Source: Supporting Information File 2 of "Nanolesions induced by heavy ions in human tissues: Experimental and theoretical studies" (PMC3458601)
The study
The authors irradiate cells with energetic heavy ions, which damage DNA along narrow tracks, and use live imaging and staining to study the damage and its repair in compact heterochromatin and looser euchromatin. They also model the energy deposition.

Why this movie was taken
It is a high-resolution, live view of a single chromocenter (a heterochromatin domain) in the nucleus of a mouse embryo fibroblast (MEF) exposed to high-energy uranium ions, with an ion track crossing the chromocenter. Red is Cherry-tagged HP1α, marking chromocenters; green is GFP-tagged XRCC1, a DNA repair protein; overlap appears yellow. Single panel. The printed clock runs from 0.0 to 663.3 s over 100 frames, about 6.7 s apart on average. Scale bar 1 µm. The moment of irradiation is not stated; for the companion movie, the authors say shot noise marks it. Frames are probably maximum projections of 3-D stacks, as in that movie.

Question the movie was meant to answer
How do the repair protein and the hit chromocenter behave over time, in intensity, position and shape?

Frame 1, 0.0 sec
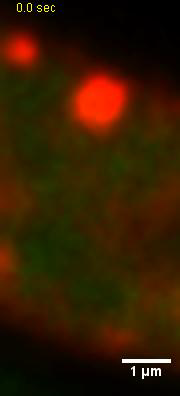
This fibroblast nucleus packs the satellite repeats flanking its centromeres into chromocenters, compact domains whose H3K9-methylated nucleosomes bind HP1α. In other work, HP1α exchanges within seconds to minutes, so a chromocenter is a stable shape maintained by mobile protein. XRCC1 is a repair scaffold that normally roams the nucleoplasm. When DNA breaks, PARP1 builds poly(ADP-ribose) chains at the site, and XRCC1 binds them and brings in partners such as ligase III. A uranium ion leaves dense, clustered breaks along a narrow track, so the experiment asks whether XRCC1 can reach breaks inside compact heterochromatin, and whether the lesion then moves or the domain loosens.

At present the nucleus shows no sign of a damage response. HP1α is concentrated in a rounded, smooth-edged chromocenter about 1 µm across, with a smaller one nearby, both close to the nuclear border; weaker HP1α signal spreads through the rest of the nucleus. XRCC1 is dim and diffuse, with no focus or line in the chromocenter or the surrounding chromatin. This is probably the state before the ion hit, or before XRCC1 has had time to gather. Strong HP1α signal could hide a little XRCC1 inside the chromocenter, so only a distinct local rise will count as recruitment.

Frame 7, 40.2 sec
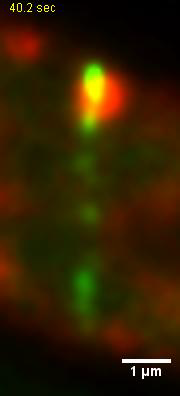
XRCC1 is being recruited to breaks along the ion track, within seconds of the hit. Single-frame specks at 6.7 s are probably radiation shot noise marking the hit, which supports reading 0.0 s as pre-irradiation. By 13.4 s XRCC1 forms a faint, beaded line across the nucleus and through the chromocenter, off-centre. This speed fits capture of mobile XRCC1 on poly(ADP-ribose), rather than new synthesis.

XRCC1 brightens most where the track meets heterochromatin: first at the chromocenter edge facing the nuclear border (20.1 s), then at the opposite edge (26.8 s). The interior is not empty, though. It rises along its whole length from 13.4 s, and by 26.8 s even its dimmest part is several times brighter than the nucleoplasm; it only looks half-filled at 40.2 s because the border-side half is already the brighter. XRCC1 therefore enters compact heterochromatin within about 20 s of the hit, but builds up there more slowly than at the edges. Compaction may slow its entry, or the edges may carry more accessible breaks. Euchromatic XRCC1 stays weaker and patchy.

HP1α retains a compact domain, slightly narrower on the track side. The small neighbour dims too, so bleaching or focus probably explains some HP1α loss.

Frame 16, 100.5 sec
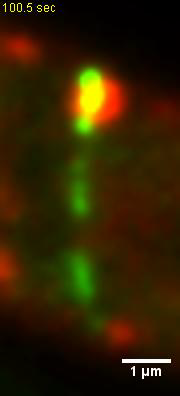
XRCC1 now fills the damaged path through the chromocenter at high density, so compact heterochromatin slows its build-up by tens of seconds at most. The bright part spreads inward from the nuclear-border edge and joins the opposite edge by about 60 s, then the interior stretch brightens and widens through 100 s. Probably poly(ADP-ribose) keeps capturing mobile XRCC1, although saturation would exaggerate the widening. The nucleoplasmic XRCC1 nearby dips by roughly 15% over the first minute or so, as expected if the track draws on that mobile pool. The inner-edge focus recovers and sharpens by 94–100 s, so its earlier fading was a fluctuation, not lost repair protein.

XRCC1 also accumulates in euchromatin, where separate specks grow into short segments with gaps between them; the segment near the far nuclear border brightens most, then softens at 100 s. The segments shift slightly relative to one another, as expected if each rides on its own moving chromatin.

HP1α still overlaps XRCC1 and the domain stays compact. XRCC1 caps protrude beyond both HP1α edges, but they appeared early, so they probably mark damaged flanking chromatin; outward lesion movement or local HP1α loss remains possible.

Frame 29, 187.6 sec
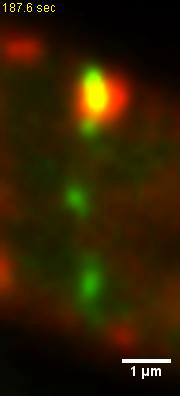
XRCC1 has passed from net accumulation to net loss along the track, and the loss is uneven. Total XRCC1 in the chromocenter peaks at about 90 s, holds until about 134 s, then falls. Inside the domain it drains mainly from the inner third: between about 147 and 175 s the bright rod shortens by roughly 0.3 µm toward the nuclear border, leaving a gap between it and the inner-edge focus. That focus dims from about 147 s, recovers at 174–181 s and dims again by 187.6 s without disappearing. In euchromatin, the mid-nucleus segment loses its weaker end and shortens to a spot, while the segment near the far border also contracts and loses its trailing end.

Nucleoplasmic XRCC1 recovers rather than falls while the track dims, so GFP bleaching alone does not explain the loss; release probably does. In other work XRCC1 at breaks is replaced within about 24 s (PMC2039748), so brightness reports the balance of binding and release. Shrinking poly(ADP-ribose) could tip it, but XRCC1 can also stay at laser-made breaks after poly(ADP-ribose) is gone (PMC3784821), and this movie does not show poly(ADP-ribose).

The chromocenter keeps the strongest XRCC1 signal; denser breaks or slower release could explain this, though saturation may hide part of its decline. HP1α stays compact around the track, without clear loosening. The mid-nucleus spot drifts sideways by about 0.2 µm relative to the other sites, consistent with local chromatin motion.

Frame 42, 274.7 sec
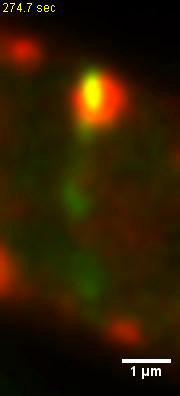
XRCC1 keeps leaving the track, faster in euchromatin, while the chromocenter still holds a strong core. The far-border segment lengthens again by about 201–214 s, so its earlier contraction was partly fluctuation; it then fades steadily from about 248 s. By 274.7 s both euchromatic sites are dim, diffuse patches that have lost about half or more of the signal they had at 187.6 s, but they remain above the nucleoplasm. The chromocenter's inner-edge focus is still distinct until about 241 s, then weakens, and by 274.7 s it is only a shoulder on the rod. Nucleoplasmic XRCC1 barely changes over this time, so release probably matters more than bleaching, with focus drift contributing. Retention in heterochromatin could reflect denser breaks or slower escape.

Inside the chromocenter, the XRCC1 rod narrows from about 0.5 to 0.4 µm and stays centred on the nuclear-border half. HP1α stays compact and seems to enclose more of the rod. The outer XRCC1 cap looks covered by HP1α from about 248 s, but HP1α there does not rise: XRCC1 in the cap falls. This is loss of repair protein from the flanking chromatin, not HP1α rebinding.

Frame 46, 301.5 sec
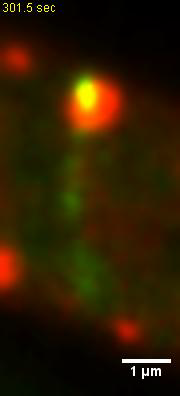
Heterochromatic XRCC1 is drawing into a short core in the nuclear-border half of the chromocenter. Its inner half keeps dimming between 274.7 and about 295 s and the bright part retreats by about another 0.1 µm, continuing the shortening seen since about 150 s, while the outer end keeps its place near the domain edge. The core's centre hardly shifts within the domain, and its brief broadening at 301.5 s is within frame-to-frame variation. Uneven release along the track therefore explains the shortening more simply than lesions moving toward the border, although movement is not excluded.

HP1α remains dense over the inner half, without general loosening. At the outer edge a cap with little HP1α flickers, because its XRCC1 varies while HP1α stays level.

Euchromatic XRCC1 persists as dim, changing patches at nearly constant brightness.

The nucleus itself changes shape: between about 260 and 300 s it narrows across the track by about 0.3–0.4 µm. The hit chromocenter and its nearby neighbour move inward by 0.1–0.2 µm, while the chromocenter at the far border stays put, so the spacing between the two sides shrinks. Deformation or slight tilting of the nucleus fits this better than a shift of the whole nucleus.

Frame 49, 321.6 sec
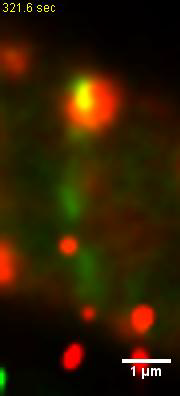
XRCC1 in the hit chromocenter dims, so its core shows as a slimmer streak after 301.5 s; its true width changes only from about 0.47 to 0.40 µm. The core holds its length, and its inner end has stopped retreating, so it shows no further shortening toward the nuclear border. HP1α keeps its width; it only appears to reach further along the core's flank because XRCC1 there has fallen. Release of XRCC1 is the simplest reading. The HP1α-poor outer cap still flickers.

Euchromatic breaks keep some XRCC1: the mid-nucleus patch dims, then sharpens at 321.6 s along with the far-border segment. Refocusing is likelier than fresh recruitment, because both sharpen together.

The sharp spots at 321.6 s are probably radiation shot noise, not new chromocenters: they appear in one frame, some outside the nucleus. They suggest another beam pulse, so a second hit on this nucleus is possible. No new XRCC1 line is visible yet; the first took several seconds to appear.

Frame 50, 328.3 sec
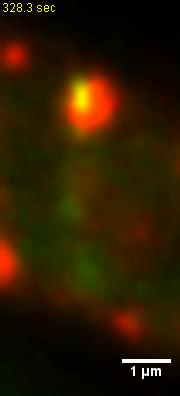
The nucleus shows no new damage response 6.7 s after the probable beam pulse. The intense spots have all vanished, inside and outside the nucleus, which confirms that they were radiation noise and not HP1α assemblies. The small chromocenter at the far nuclear border, present since the start and partly masked by one of the spots, is still there. The first hit produced a faint XRCC1 line within about this interval, so a second ion through this region now looks less likely. A weaker response, from bleached or already bound XRCC1, could still be hidden.

Along the original track, the chromocenter keeps its slim, off-centre XRCC1 core inside compact HP1α, with no further shift toward the edge. Both euchromatic patches dim again, undoing their brief sharpening. This fits focus flicker better than a burst of recruitment followed by release, especially as the small neighbouring chromocenter sharpens at the same time.

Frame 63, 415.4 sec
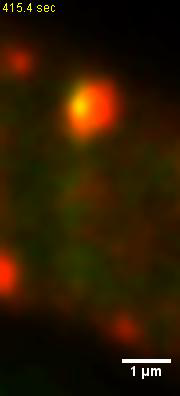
XRCC1 is still bound along much of the original track almost seven minutes into the recording, so repair-factor release is slow and incomplete. From 328.3 to 415.4 s the chromocenter core holds about seven to nine times the nucleoplasmic level without a clear further decline. At 402.0 s the core, its inner-edge focus and the mid-nucleus site all sharpen together, joined by a thin euchromatic line, then all soften by 415.4 s. Refocusing explains this better than synchronous recruitment and release, so part of the inner-edge focus's earlier fading was probably a focus effect too.

The line follows the old path and no second track has appeared about 94 s after the probable beam pulse, making another hit here unlikely.

Inside the chromocenter, XRCC1 slowly moves sideways toward one flank of compact HP1α. The core's centre was about 0.13–0.14 µm off the domain's midline before 300 s and lies about 0.2 µm off it by 400 s, and its flank-side edge is closer to the HP1α edge, with no change in core width. Damaged chromatin working outward would do this, but so would slight rotation of the domain or a change in its outline. The shift is across the track, not toward the nuclear border. All the chromocenters drift roughly together by 0.1–0.2 µm.

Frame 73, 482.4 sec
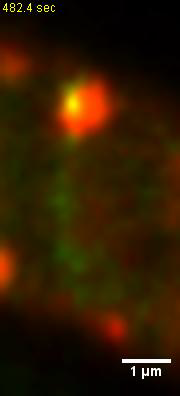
XRCC1 remains concentrated on one flank of the hit chromocenter eight minutes into the recording. Its core flickers strongly: it dims from 422.1 s, is bright again for one frame at 442.2 s, falls nearly to the HP1α background at 448.9–455.6 s, stays weak through 475.7 s, and is compact and bright at 482.4 s. Part of the drop at 448.9 s is a one-frame dimming of XRCC1 across the whole nucleus, and at 455.6 s HP1α in the domain dims as well. The sharp frames at 442.2 and 482.4 s show nearly equal core brightness, with euchromatic XRCC1 sharpening alongside, so axial movement of a narrow structure probably explains the cycle better than unbinding and rebinding.

Euchromatic XRCC1 also persists, as beads at 442.2 s, a faint line at 462.3 s and a beaded one at 482.4 s. Since an ion track is straight, the bends suggest that damaged chromatin segments have moved unequally.

HP1α shows a shallow notch beside the outer XRCC1 at 462.3–469.0 and 482.4 s, but hardly at 475.7 s, so it may be local thinning, domain rotation or focus, and the domain stays compact. The chromocenters drift together by up to about 0.2 µm, probably with the nucleus.

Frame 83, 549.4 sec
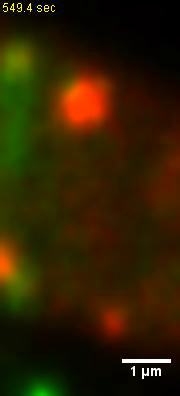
XRCC1 is now responding to what is probably a second ion hit. A single-frame XRCC1-channel spot at 489.1 s is probably beam noise, and in that same frame a fresh band is already faintly visible, about 1.2 µm from the first track and roughly parallel to it. The hit therefore probably fell within a few seconds of 489 s. XRCC1 rises together along the band, in the small neighbouring chromocenter and on the flank of another chromocenter further along, and climbs until about 520–530 s, before starting to ease by 549.4 s. The small chromocenter gains most, to about five times the nucleoplasm, and XRCC1 overlaps its HP1α from about 495.8 s. An XRCC1 focus just beyond the nuclear border rises in parallel, perhaps in an adjacent nucleus crossed by the same ion.

The first track's core drops between 482.4 and 495.8 s, but only back to the weak level it had at 456–476 s, because 482.4 s was one sharp frame. By 549.4 s just a weak rim remains. The nucleoplasm does not dim while the new band grows, so there is no sign that new breaks are stealing XRCC1. In other work XRCC1 turns over fast enough to reach the last lesions inflicted (PMC2039748). HP1α stays compact, with a shallow indentation still coming and going.

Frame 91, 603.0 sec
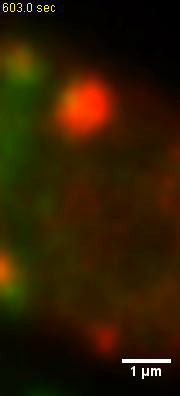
XRCC1 begins to leave the second track about 100 s after it appeared there. Its euchromatic band holds most of its signal until about 596 s, breaks into beads, and by 603.0 s is diffuse and down to roughly 60% of its peak excess over the nucleoplasm. The apparent dip at 569.5 s is a one-frame loss of XRCC1 signal across the whole nucleus, not release. The small neighbouring chromocenter loses about as much as the band, and its XRCC1 now lies mostly on the inner flank, next to HP1α, while the chromocenter further along keeps most of its signal. Heterochromatin therefore does not uniformly outlast euchromatin on this track. The focus outside the nucleus dims sharply after 562.8 s and almost vanishes, but it may have drifted out of view.

In the first-hit chromocenter, XRCC1 is only a faint rim and does not rebound as the second track fades. HP1α changes outline slightly but remains compact.

The small far-border chromocenter moves about 0.2 µm further from the hit one, bringing their spacing to 4.7 µm, close to the 4.8 µm at the start. The nucleus had narrowed earlier and is now relaxing, so this domain is probably riding on the nuclear border rather than moving independently.

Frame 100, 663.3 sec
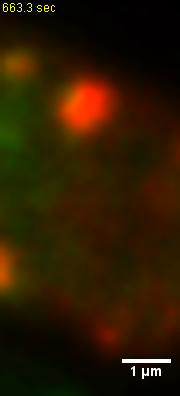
XRCC1 continues to leave the second track, now mainly from its heterochromatic sites. At the small neighbouring chromocenter, XRCC1 flickers, still strong at 616.4 and 629.8 s, but from 643.2 s little remains beyond its overlap with HP1α. The chromocenter further along thins by about a quarter of its excess XRCC1 and keeps a clear flank signal. The euchromatic band between them changes little after 603 s and persists as a diffuse patch, so heterochromatin does not clearly outlast euchromatin here as it did on the first track. Release probably dominates, since nucleoplasmic XRCC1 stays almost level; falling poly(ADP-ribose) may drive it, but this movie does not report it.

The first-hit chromocenter keeps a faint XRCC1 rim on the same flank, with a fluctuating shallow HP1α indentation beside it. The domain remains compact, so a uranium track did not visibly disperse it within eleven minutes. XRCC1 ended off-centre, but outward lesion movement remains unproven. XRCC1 loss also does not show that the breaks are sealed.

The far-border chromocenter stays at about its starting distance from the hit one, as the nucleus keeps the wider shape it has regained.

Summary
Chromocenters are compact heterochromatin containing mobile HP1α, and XRCC1 is a mobile repair scaffold that, in other work, binds poly(ADP-ribose) made at DNA breaks. At 0.0 s, HP1α fills a smooth chromocenter and XRCC1 is diffuse. Noise at 6.7 s probably marks the ion hit. By 13.4 s XRCC1 forms a faint line through euchromatin and chromocenter, and by about 60–100 s it fills the path through heterochromatin, where it peaks. From about 140 s XRCC1 declines unevenly. The rod in the chromocenter loses its inner part mostly between about 147 and 200 s and becomes a short core, while euchromatic segments shrink to dim patches by 274.7 s. Between about 300 and 430 s the core lies progressively closer to one flank of HP1α; it is last seen bright at 482.4 s, and only a faint rim remains by 549.4 s. Probable beam noise at 321.6 s produces no new track here, but a second XRCC1 band begins at 489.1 s, again with a noise spot, peaks by about 520–530 s and partly fades by 663.3 s. HP1α stays compact throughout. The nucleoplasmic XRCC1 stays nearly level, so release rather than bleaching probably drives the losses, with focus swings adding flicker.

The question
The movie answers this partly. Intensity is clearest: XRCC1 enters compact heterochromatin within about 20 s of the hit, builds up over the next minute, lasts longer there than in euchromatin (187.6–321.6 s), then fades, although focus swings and saturation prevent reliable rates. For position, two changes are visible. The rod shortens toward the nuclear-border half, which uneven release explains. Its core also shifts across the domain toward the near flank, from about 0.13 to 0.2 µm off the midline by 400 s. This small shift fits damaged chromatin moving outward, which carbon-ion work reports for chromocenters (reviewed in PMC3472778), but the track began off-centre and domain rotation could look similar. In the authors' companion movie, a chromocenter still holds a rod across it at 562 s, so neither shortening nor early loss is universal. For shape, HP1α shows a shallow notch beside XRCC1 that comes and goes, without general dispersal. Local decondensation within the lesion remains unresolved.

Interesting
1. *A second hit.* The parallel XRCC1 band that starts at 489.1 s shows that this nucleus could still mount a response after its first. I am fairly confident of the hit and of its time to within several seconds. The first track does not visibly lose XRCC1 to it. Measuring XRCC1 per ion in aligned beam-pulse records would test whether the first response weakens the next.

2. *Longer XRCC1 retention in heterochromatin.* Denser breaks, slower poly(ADP-ribose) removal or trapping could explain it. I am moderately confident for the first track; on the second, one chromocenter outlasts the euchromatic band and the other does not. FRAP of XRCC1 at both sites, with and without PARG inhibitor, plus a break marker to normalise for dose, would separate these causes.

3. *Moving chromatin in a changing nucleus.* The bent, beaded first track at 482.4 s suggests that damaged segments move independently. The nucleus also narrows, mostly around 260–300 s, and later widens again, carrying the far-border chromocenter in and back out. My confidence is moderate for the shape change and low for independent motion, because projection and tilt could contribute. Three-dimensional tracking with a lamina marker and unirradiated controls would test whether damage increases mobility.

